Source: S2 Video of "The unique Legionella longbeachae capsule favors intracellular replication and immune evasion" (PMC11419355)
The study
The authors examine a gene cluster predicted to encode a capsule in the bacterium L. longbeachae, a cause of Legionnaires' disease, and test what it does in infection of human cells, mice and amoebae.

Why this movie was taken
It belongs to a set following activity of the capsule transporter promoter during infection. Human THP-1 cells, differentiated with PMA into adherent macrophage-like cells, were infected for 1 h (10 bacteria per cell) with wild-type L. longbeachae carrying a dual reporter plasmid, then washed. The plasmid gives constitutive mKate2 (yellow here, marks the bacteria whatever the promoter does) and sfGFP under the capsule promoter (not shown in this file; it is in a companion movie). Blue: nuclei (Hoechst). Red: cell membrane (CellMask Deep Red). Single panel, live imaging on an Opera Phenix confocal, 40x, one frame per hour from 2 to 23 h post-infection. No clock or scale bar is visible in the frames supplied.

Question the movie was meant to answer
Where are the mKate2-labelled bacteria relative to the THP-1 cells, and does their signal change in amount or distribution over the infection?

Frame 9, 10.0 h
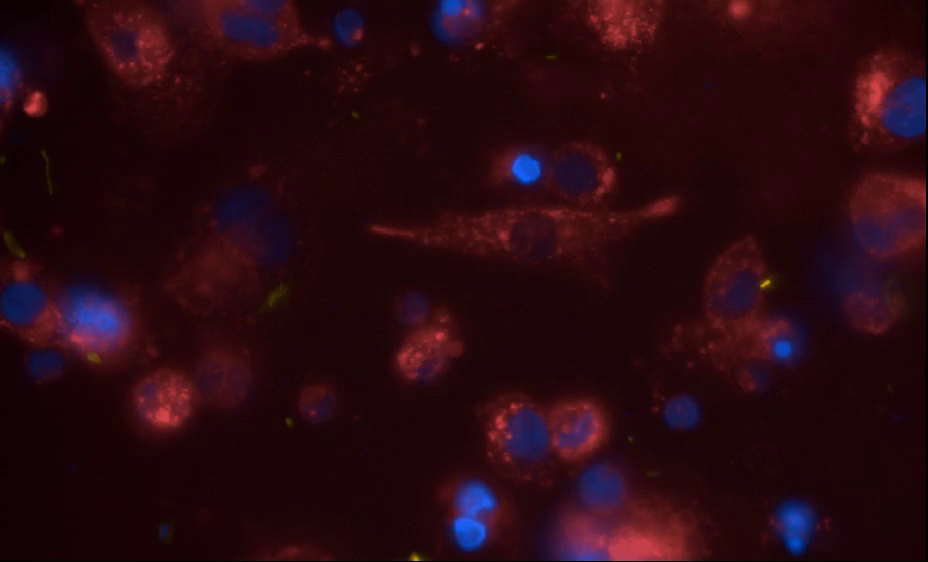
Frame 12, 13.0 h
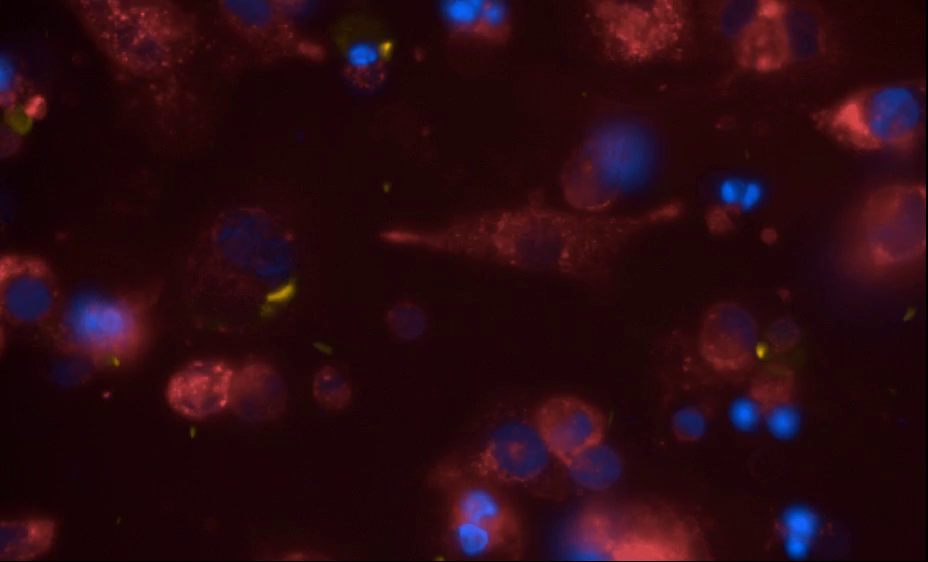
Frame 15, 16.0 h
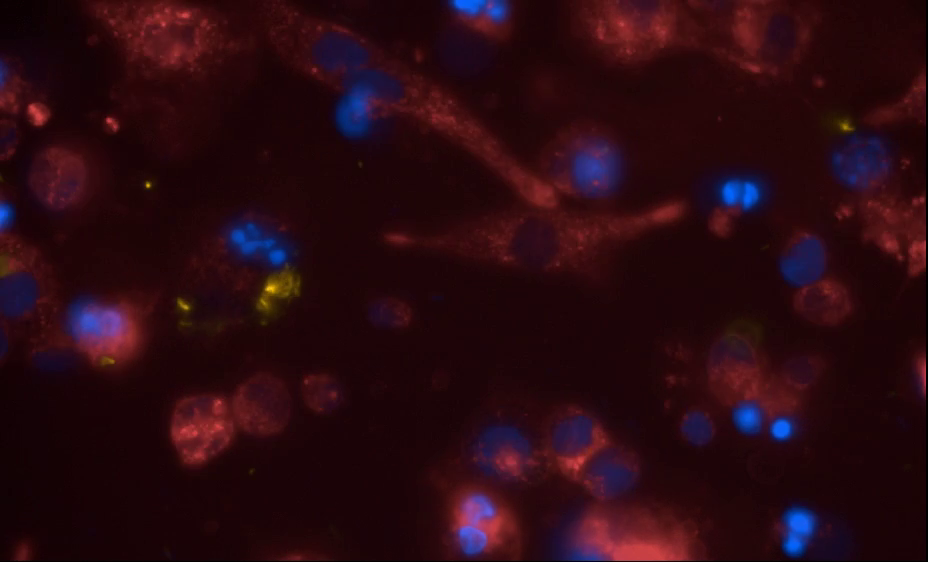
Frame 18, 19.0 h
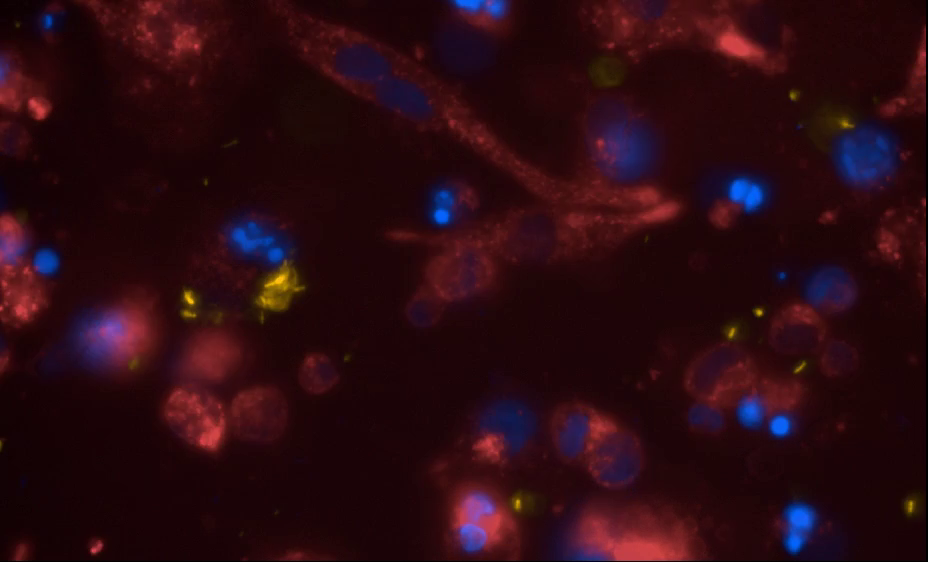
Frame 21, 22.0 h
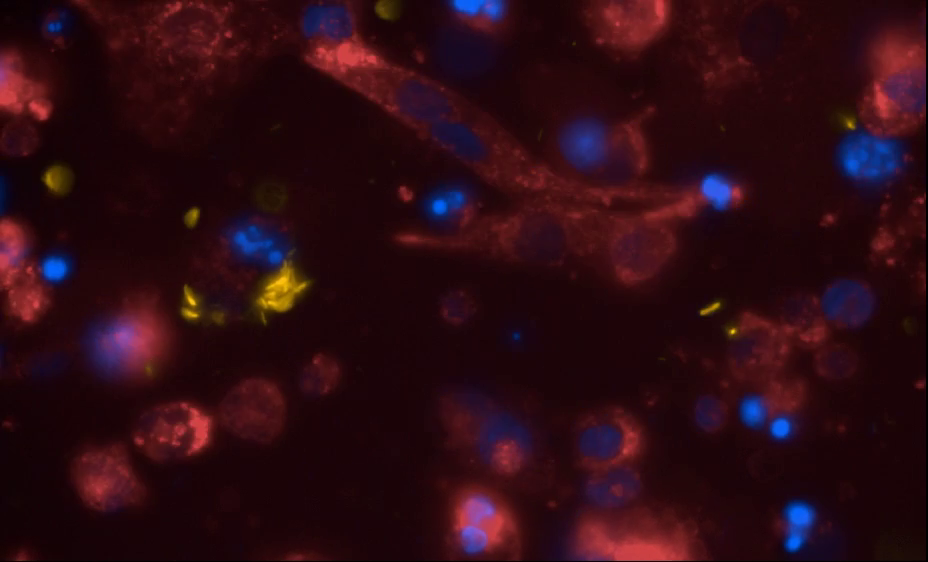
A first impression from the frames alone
Most bacterial accumulation occurs in a host whose chromatin has already fragmented and then stays frozen. Seen: mKate2 beside the nucleus becomes a thick body by 13 h. The nucleus collapses into bright lumps between 13 and 14 h. Both patches then keep gaining area and brightness to 23 h, while the chromatin lumps barely move, shrink or disperse. Known: host death usually ends the replicative niche or releases the bacteria. Inference: a corpse arrested at one stage of death may still feed and confine bacteria, or its membrane may already be open with growth continuing on host debris. One host only.

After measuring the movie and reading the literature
Bacterial signal keeps rising in one collapsed macrophage
In one human macrophage whose nucleus broke into condensed lumps at about 13-15 hours, the signal from Legionella longbeachae went on rising for at least eight more hours, but two other macrophages gained bacterial signal with no nuclear break-up that could be seen.

Two things limit this case from the start. No dye shows that the host is dead, and no z-stack or colony count shows that the bacteria divide. The one independent field did not repeat the order of events: only 1 of 3 accumulating hosts shows nuclear break-up first.

Within that single macrophage, the description is largely right. Its bilobed nucleus is mottled at 13 h, lumped at 14 h and settled by 15-16 h. It then stays nearly fixed: aligned images correlate at 0.974 or better with the 16 h frame. It is not quite frozen, since lumps merge and the bright area shrinks after 18 h.

Bacterial signal keeps rising. At 15 h it is 30% of its final value, and area is 47%. From 15 to 23 h signal rises 3.3-fold and area 2.1-fold while the neighbouring nucleus stays equally sharp, which argues against focus as the cause of this later part. Earlier, the cell is mounded and blurred, so the load before 13 h is undercounted. In the small patch, area more than doubles after 17 h with nearly constant brightness, as expected of more bacterial length. The large patch, in contrast, also gets brighter, so protein accumulation or stacking contributes.

The rise is near-linear, with apparent doubling stretching from 2.6 to 6.0 h. S4 host A, with no visible nuclear break-up, was similar or faster, so there is no sign that collapse promotes growth. S4 host B also accumulates with an unlumped nucleus. Beside a nucleus with clumping chromatin at the right edge of the main field, a bacterial patch shows no clear growth. Membrane stain falls to background by 15 h, but was almost as low at 3 h, so it is weak evidence of death. GFP rises in the same host, suggesting protein synthesis, but its degradation tag failed.

The paper prints this host as Fig 3B and reports GFP continuously increasing in intracellularly replicating bacteria, without mention of the broken nucleus in the passages read. Its Annexin V figure is a single-time strain comparison. Growth in dead macrophages is established for M. tuberculosis, with dyes and 90 of 92 cells; for L. pneumophila, growth with active caspase-3 and delayed apoptosis is reviewed. What remains new is one unproven L. longbeachae example. Cause of death, membrane state, division and nutrition are all untested.

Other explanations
1. Focus/geometry: the cell flattens at 12-14 h and brings existing bacteria into the plane. For: nucleus blurred 8-12 h, sharp from 13-14 h; dim out-of-focus arc between the patches at 13-15 h. Against: rise continues to 23 h with stable nuclear focus. Likely part of the 12-15 h step; about 15% as the whole explanation.
2. Fluorescent protein accumulating in a fixed number of bacteria. For: stable reporter, near-linear rise, large-patch brightness nearly doubles, high-threshold area rises faster than low-threshold area. Against: 2.1-fold area rise, 7-fold in the small patch, new rods visible. Contributes; about 15% as sole cause.
3. Capture of free bacteria (no antibiotic used). For: free bacteria drift through the field, and the small patch first appears at 14 h. Against: smooth hourly gain at fixed sites. About 5%.
4. Host death unrelated to infection (light, dye, culture). This bears on cause, not on the order of events. For: bright condensed nuclei without visible bacteria in the same field (by eye, not counted); a right-edge nucleus with clumping chromatin (CV 0.14 to 0.38) beside a bacterial patch that stays at 13,000-26,000 without a clear trend. Cause of death is undecidable here.

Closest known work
Nearest: PMC5319838 (opened at passages). M. tuberculosis grows in dead human macrophages, 90 of 92 dead cells positive, staying attached to the corpse as a clump; dead-cell doubling 21-25 h, faster than in live cells. Same: time-lapse bacterial increase confined to a corpse. Differs: organism, many cells, death timed by motion and DRAQ7, growth faster after death; here relative rate falls.
PMC5350509 (opened at passages): M. tuberculosis continues replicating in PI-positive necrotic human macrophages. Same idea, other organism, with a membrane dye.
PMC5311068 (opened at passages): L. pneumophila live imaging with TMRM/DRAQ7 in mouse macrophages, population death curves; growth depends on evading early death. No single-cell growth after death in the passages read.
PMC4829591 (review, opened at passages): caspase-3 active in permissive macrophages without immediate apoptosis and promoting L. pneumophila growth; apoptosis delayed. Close concept, no single-cell timing, other species.
PMC5955200 (opened at passages): commentary on Legionella-induced death in two hosts; no post-death growth in passages read.
PMC2689937 (not opened; search only): rapid apoptosis of dendritic cells limits L. pneumophila, the opposite outcome.
Left as new: only a single L. longbeachae example of a known kind, death unproven. Searches on L. longbeachae host death and necrotrophic Legionella growth gave no matching paper in this library.

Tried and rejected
First footprint sum started too low and clipped the large patch (irregular totals); replaced by checks. Exponential growth after 15 h: linear fits better. Acceleration after death: not testable before 13 h because of defocus, and no sign after. General rule that accumulation follows fragmentation: not supported, S4 hosts A and B accumulate without visible fragmentation. Host A signal falls at 23 h (419,785 to 348,739) as the cell moves, and host B is out of focus, so both are imperfect comparators. Free-bacterium peak brightness as gain control: too few and variable. GFP as an independent growth test: rejected, it is stable. Membrane stain as proof of death: rejected, equally low at some earlier times.

